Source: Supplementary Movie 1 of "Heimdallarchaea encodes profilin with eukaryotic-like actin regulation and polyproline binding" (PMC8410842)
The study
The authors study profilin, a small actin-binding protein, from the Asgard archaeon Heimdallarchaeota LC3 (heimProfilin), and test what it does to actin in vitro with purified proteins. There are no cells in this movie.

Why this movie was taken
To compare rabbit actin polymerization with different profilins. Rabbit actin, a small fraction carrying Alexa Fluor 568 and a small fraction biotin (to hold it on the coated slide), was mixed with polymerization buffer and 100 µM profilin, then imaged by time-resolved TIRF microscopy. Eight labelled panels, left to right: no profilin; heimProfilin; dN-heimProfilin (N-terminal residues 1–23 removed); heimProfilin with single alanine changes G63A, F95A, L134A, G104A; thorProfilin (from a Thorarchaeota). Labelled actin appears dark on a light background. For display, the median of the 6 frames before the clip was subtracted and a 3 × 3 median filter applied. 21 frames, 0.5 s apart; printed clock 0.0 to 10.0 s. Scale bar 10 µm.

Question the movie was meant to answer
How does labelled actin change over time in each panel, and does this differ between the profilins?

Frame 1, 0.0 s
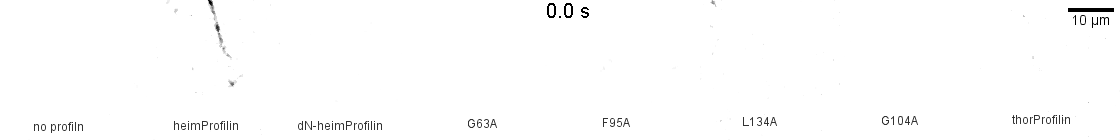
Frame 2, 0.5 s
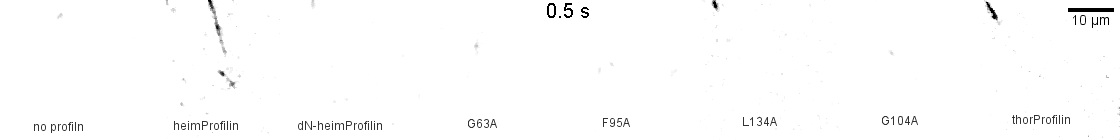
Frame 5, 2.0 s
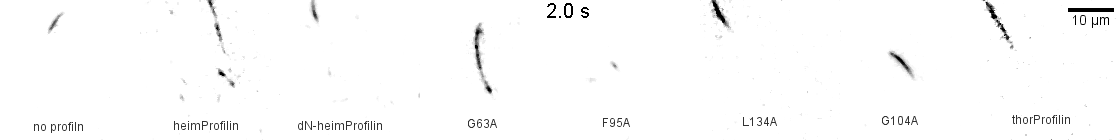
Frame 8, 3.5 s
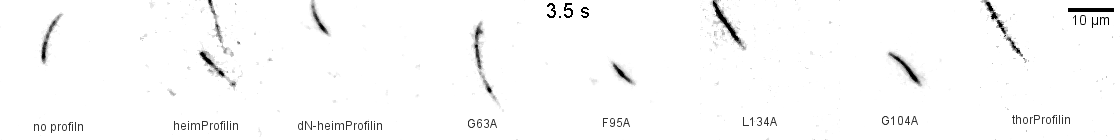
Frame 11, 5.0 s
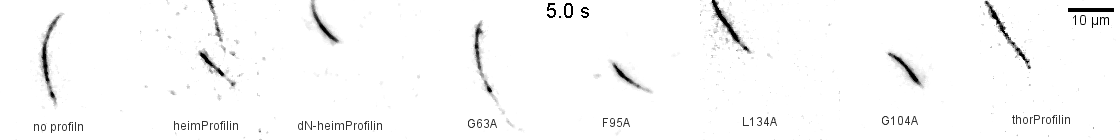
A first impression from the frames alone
Cloud of short, flickering actin pieces mostly confined to wild-type heimProfilin. Seen: many pieces of about 1 µm or less surround the two structures from the first frames, come and go between frames, and do not visibly accumulate. The no-profilin, dN, F95A and G104A fields are much cleaner. Inference: full-length heimProfilin could favour short oligomers or fragments, weakly surface-held, with residues 1-23 needed because dN lacks them. Alternatively this panel is stretched to higher contrast and shows noise.

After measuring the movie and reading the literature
Short actin pieces crowd the wild-type profilin field
In the one field shown with full-length Heimdallarchaeota profilin, many roughly 1 µm actin pieces appear around the growing filaments and increase over 10 s, more than in the other seven panels, but one separately processed field per condition cannot show that the profilin causes them.

When actin polymerises near a sticky slide in a viscous buffer, long filaments grow while shorter ones wander into the thin illuminated layer and may settle. The first reader saw many short pieces around the two structures in the heimProfilin panel and asked whether that profilin makes them. That causal question cannot be tested here: there is one separately processed field per condition, no other movie and no raw intensity scale.

The pieces themselves are real. After masking large filaments and labels, the heim field has 27 pieces per 1000 µm² against 0.6 without profilin, 7.5 for dN and 14 for L134A. Beyond 3 µm from filaments heim keeps 23 and no other panel exceeds 8.1. Pieces are about 1 µm long; 14 of 175 tracks last at least 2 s, against none in 100 random placements. The field does not drift.

Several results go against the original description. Pieces accumulate, from 4 to 24. dN, L134A and thor also accumulate. dN pieces are fewer and fainter but persist equally well. Flicker is partly right, as two thirds of heim tracks last a single frame, although some spots merely vary in brightness while staying on.

The interpretation is therefore only partly supported. Short actin filaments are supported by size, persistence and the wider still in Fig. 3c, which is crowded with short pieces. A special oligomer state is untested. A need for residues 1-23 is untested and weakened, because dN also has pieces in the movie and in Fig. 3c. A four-fold gain difference would equate dN with heim in the movie. Pyrene curves show slower assembly with heimProfilin and not dN, which could leave shorter filaments at equal age, but the authors infer less nucleation.

The simplest account is filaments formed during the 5-minute incubation landing on or lingering near the surface, a process the authors invoke for filaments that appear suddenly. Landing was not seen directly, and persistence weakens away from the filaments.

The source paper displays the pieces in Figs 2a and 3c without describing or counting them in the passages read. The nearest other opened paper concerns mammalian profilin, nucleation suppression and barbed-end growth. What is left as new is a measurement in one field. Mutant labels also appear exchanged between Fig. 2a and the movie, so mutant comparisons need care.

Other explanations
1. Contrast differences explain part of the panel gap (about 45 %; sole cause of the heim pieces about 10 %). For: backgrounds clipped to white; dN at threshold 15 (7.5) matches heim at 60 (6.5), a 4-fold gain gap; L134A at 15 (14.2) is near heim at 30 (17.8). Against: away from filaments L134A falls to 5.4 and heim stays 23.0, and L134A pieces barely persist (0.08); at threshold 2 no profilin reaches only 5.8, though values may already be clipped away.
2. Field choice or time after mixing, not profilin identity (about 50 %). For: one field each; Fig. 3c no-profilin and dN fields contain short pieces although the no-profilin movie panel is nearly empty; no matched time stated. Against: heim is densest by eye in both Fig. 3c and the movie, if independent.
3. heimProfilin shortens or multiplies filaments through residues 1-23 (about 17 %). For: heim 27.4 against dN 7.5; pyrene assembly slowed by heim, not dN. Against: dN pieces exist, persist and accumulate; the paper infers less nucleation, not more; L134A, said to act like heim, is sparse away from filaments.
4. Fragments of the main filaments (about 5-10 %). For: density falls from 42 to 14 per 1000 µm² between 0-2 and 7-12 µm. Against: 23.0 remains >3 µm away; no release event identified; near zone includes halo.
5. Drift residuals (<5 %). 6. Profilin aggregates (<5 %): only actin is labelled; profilin alone did not pellet.

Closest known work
Nearest opened: PMC8410842 (source). Same: the pieces are displayed in Figs 2a and 3c. Left as new: only their count, persistence and accumulation in one field; a profilin-specific effect is not established.
PMC6867828 (opened at search passages): mammalian profilin suppresses spontaneous nucleation and profilin release limits barbed-end growth, in TIRF assays; the passages read do not describe a cloud of short pieces.
Abstract only, not opened: PMC8452626 (profilin inhibits nucleation; with Mical impairs assembly), PMC5464670 (apicomplexan profilin with an added actin-binding arm), PMC9433394 (Asgard gelsolins sever and cap eukaryotic actin), PMC10692737 (CAP at barbed ends).
No search returned a report of short pieces specific to a full-length Asgard profilin; this covers openly licensed titles and abstracts only.

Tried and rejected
Pixel noise as source of the heim pieces: rejected against random placement (14 against 0 tracks >=2 s). Filament halo as source of the heim excess: rejected >3 µm away. Drift residuals: no directional drift. No accumulation: rejected. Heim-only pieces or heim-only accumulation: rejected. Flow alignment: weak (axial order 0.24 from 77 non-independent detections). Equalising contrast: impossible because of clipping; only threshold sweeps were done. Fig. 3c was judged by eye, as its pixels were not available to scripts.

